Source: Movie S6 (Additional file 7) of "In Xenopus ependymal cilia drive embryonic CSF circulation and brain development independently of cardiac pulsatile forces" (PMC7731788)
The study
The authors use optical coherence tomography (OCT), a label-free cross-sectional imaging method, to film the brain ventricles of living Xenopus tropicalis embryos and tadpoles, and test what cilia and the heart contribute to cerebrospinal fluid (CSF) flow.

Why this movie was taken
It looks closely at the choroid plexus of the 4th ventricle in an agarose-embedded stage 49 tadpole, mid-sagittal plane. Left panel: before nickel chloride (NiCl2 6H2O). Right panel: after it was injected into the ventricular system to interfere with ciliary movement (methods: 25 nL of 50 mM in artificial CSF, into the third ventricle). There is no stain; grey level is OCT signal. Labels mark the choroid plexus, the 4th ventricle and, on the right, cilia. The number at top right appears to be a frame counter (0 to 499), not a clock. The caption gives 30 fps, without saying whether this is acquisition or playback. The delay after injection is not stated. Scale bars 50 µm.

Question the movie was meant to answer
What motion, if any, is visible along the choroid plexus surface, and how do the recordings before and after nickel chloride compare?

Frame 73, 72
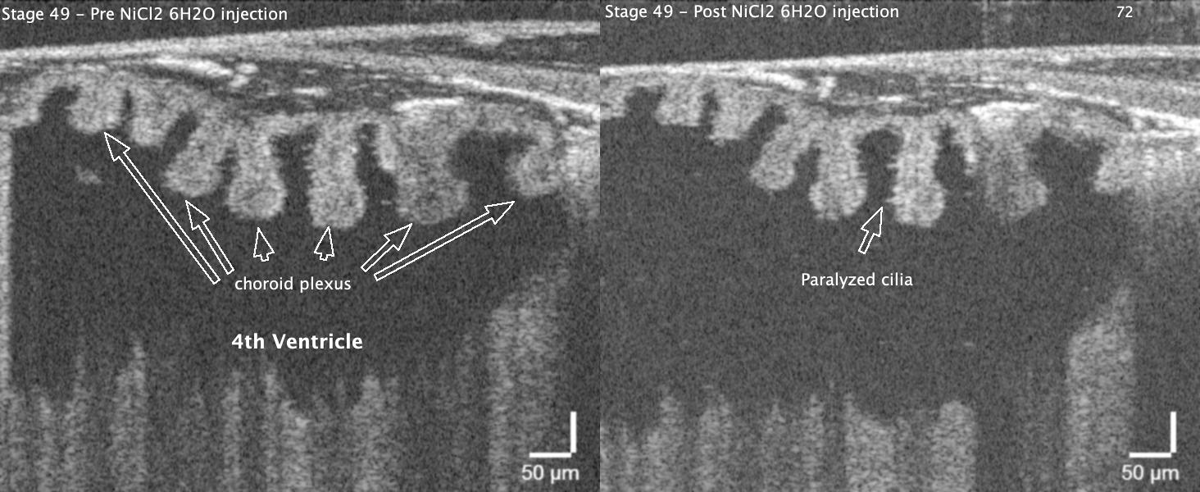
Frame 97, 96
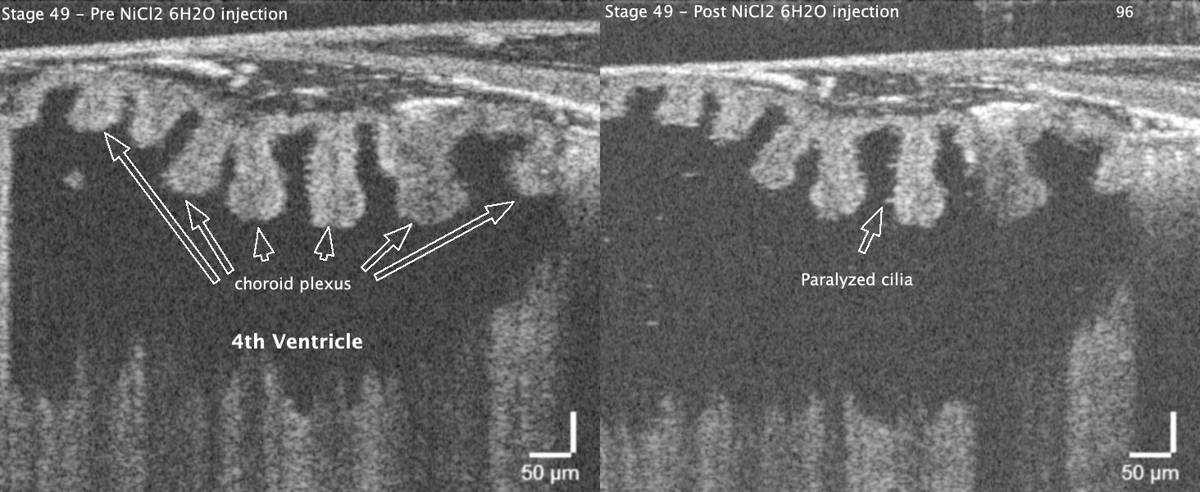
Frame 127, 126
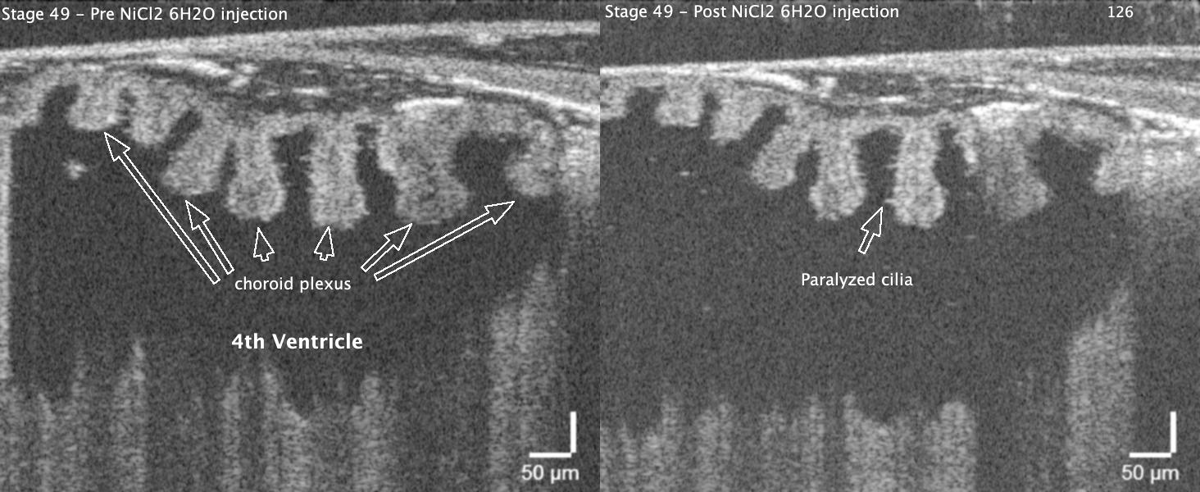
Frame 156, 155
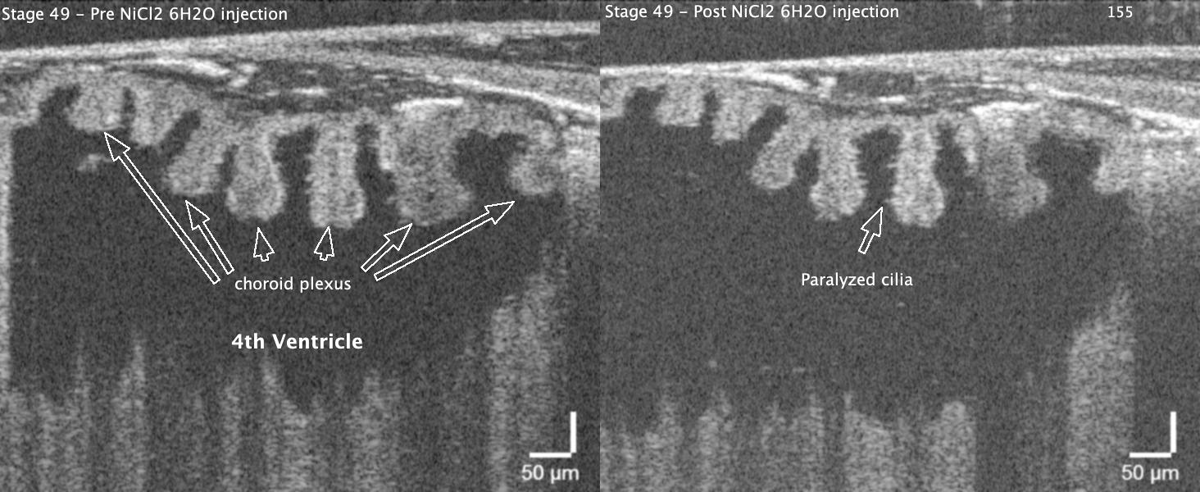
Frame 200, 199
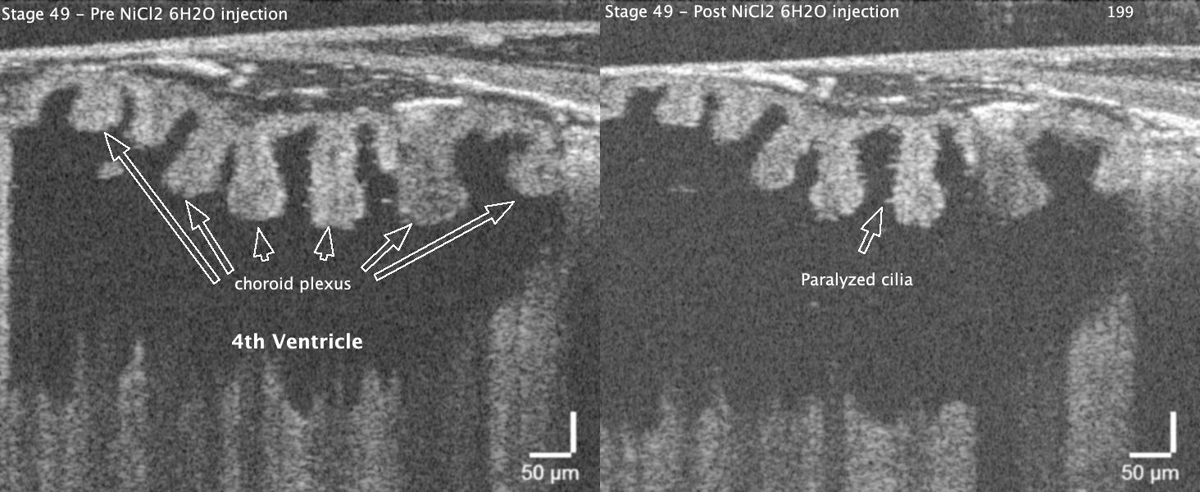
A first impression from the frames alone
A stable recirculating path close to the plexus, repeated about every 130 counts. Seen: one tumbling clump moves outward, up toward the folds, back toward the central folds and down, and its descent repeats along nearly the same line near counts 207, 342 and 472. Settling cannot explain the returns to the top. Inference: a persistent local eddy, probably driven by cilia, that could hold solutes or debris near a secretory epithelium. The background describes CSF flow but not a vortex at this scale under the folds.

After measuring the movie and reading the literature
Debris circles in a known brain-fluid eddy
Before nickel, one speck of debris in one tadpole's hindbrain ventricle goes round a small clockwise loop under the front choroid plexus folds about every 4.5 seconds, most likely carried by a clockwise swirl that the same group had already mapped there.

What cannot be settled comes first. The loop is one clump in one tadpole, no movie shows beads at these same folds and site, and there is no vehicle injection. The cause of this particular loop is therefore untested.

The motion itself is real. Before nickel the clump descends on the side facing the central folds, moves forward, rises and returns along the top: clockwise with anterior to the left. Three descents pass the same depth at frames 207, 342 and 473, within 1.5 pixels of one line, so a turn takes about 4.5 s (time base from Fig 3e). The loop is about 25 by 40 µm. Frames do not repeat. But lap 1 ran about 17 µm further forward, only two full laps overlap, and the clump fades on each rise, so part of the path is probably out of plane.

A clockwise eddy at the anterior-dorsal corner of this ventricle appears before nickel in 3 of 5 other movies opened, S3, S5 and S11, all stage 49 with beads, with rotation scores above shuffled values. Two gave no support: S7, which probably excludes the site, and S1, where I could not resolve it.

The eddy is already described. The source paper names it FF4 and draws it clockwise at this corner in Fig 2b. The group's 2019 paper describes it and reports its loss in two cilia morphants. Fig S1B shows that the posterior choroid plexus begins just behind this corner at stage 49.

I conclude, at about 80%, that the clump rides an inner streamline of FF4. Against this, the S6 loop lies about 110 µm from the left image edge while the eddy in S3 and S5 is 45-50 µm from the anterior wall, and turnover differs between movies (134 frames here; about 40-90 elsewhere). A separate fold-made eddy remains possible (about 10%).

Nickel evidence is supportive but incomplete. In S11 bead speed at the corner fell about fivefold at 5 and 20 min; a weak clockwise component remained and washing did not restore it there. In S6, 8 tracks near the matched site did not circle, but they are shorter than one lap, so a slow loop is not excluded.

What is left as new is small: a turnover time and size for one particle beside mature choroid folds. Holding of solutes near the epithelium is untested; one clump seen for about 14 s cannot show it.

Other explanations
1. A separate small eddy made by the front choroid folds (about 12%). For: loop lies under the folds, further from the left edge than in S3 and S5, and turns more slowly. Against: sense and region match FF4; no second clockwise eddy was resolved in the bead movies. Test needed: beads imaged at these folds; not available.
2. A clump tethered by a strand and swung round (about 6%). For: one body, fixed path in laps 2 and 3. Against: lap 1 displaced 17 µm; no strand seen; free beads circulate the same way in 3 movies.
3. Different clumps crossing the plane in turn (about 2% for the whole pattern; not excluded before frame 67 or across 407-434).
4. Settling, drift or repeated clip (<1%): cannot raise the clump; tissue static; frames do not repeat.

Nickel in S6: within 45 px of the matched site 8 tracks occur, none circles, net 0.07-0.37 px/frame. Overall 42 of 50 tracks drift leftward. These tracks are short (median 30, maximum 85 frames), less than one pre-nickel lap, so they show slower flow but cannot by themselves exclude a slow loop. Injection alone may cause the drift.

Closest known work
Nearest: PMC6470164 (opened), same group, X. tropicalis, OCT, stage 45: 'Immediately posterior to the cerebellar region, the dorsal ventricular surface generates a clockwise flow field' = FF4; FF1-4 lost in c21orf59 and foxj1 morphants. Same site and sense. Different: earlier stage, no single-particle turnover time. What is left as new: a size and period for one looping particle under the folds at stage 49.
PMC3350447 (opened): X. laevis; closed circular CSF movements, 'highly orchestrated and stable' by stage 46-53; no eddy under these folds.
PMC3848805 (opened): multiciliated 4th-ventricle choroid plexus; rostral flow under the roof, caudal flow ventrally.
PMC12344991 (opened): zebrafish model in which cilia make vortices that compartmentalise solutes.
PMC7731788: source paper (opened).

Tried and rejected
Repeated or spliced frames: rejected. Settling: rejected by repeated rises. Identical path every lap: rejected for lap 1. Eddy in S7: no strong clockwise centre, site probably outside the field. FF4 by velocimetry in S1: not resolved, not counted as support. First velocimetry check returned no output and was rerun smaller. A first motion count on S11 split four rows into thirds and was not used; redone by row.

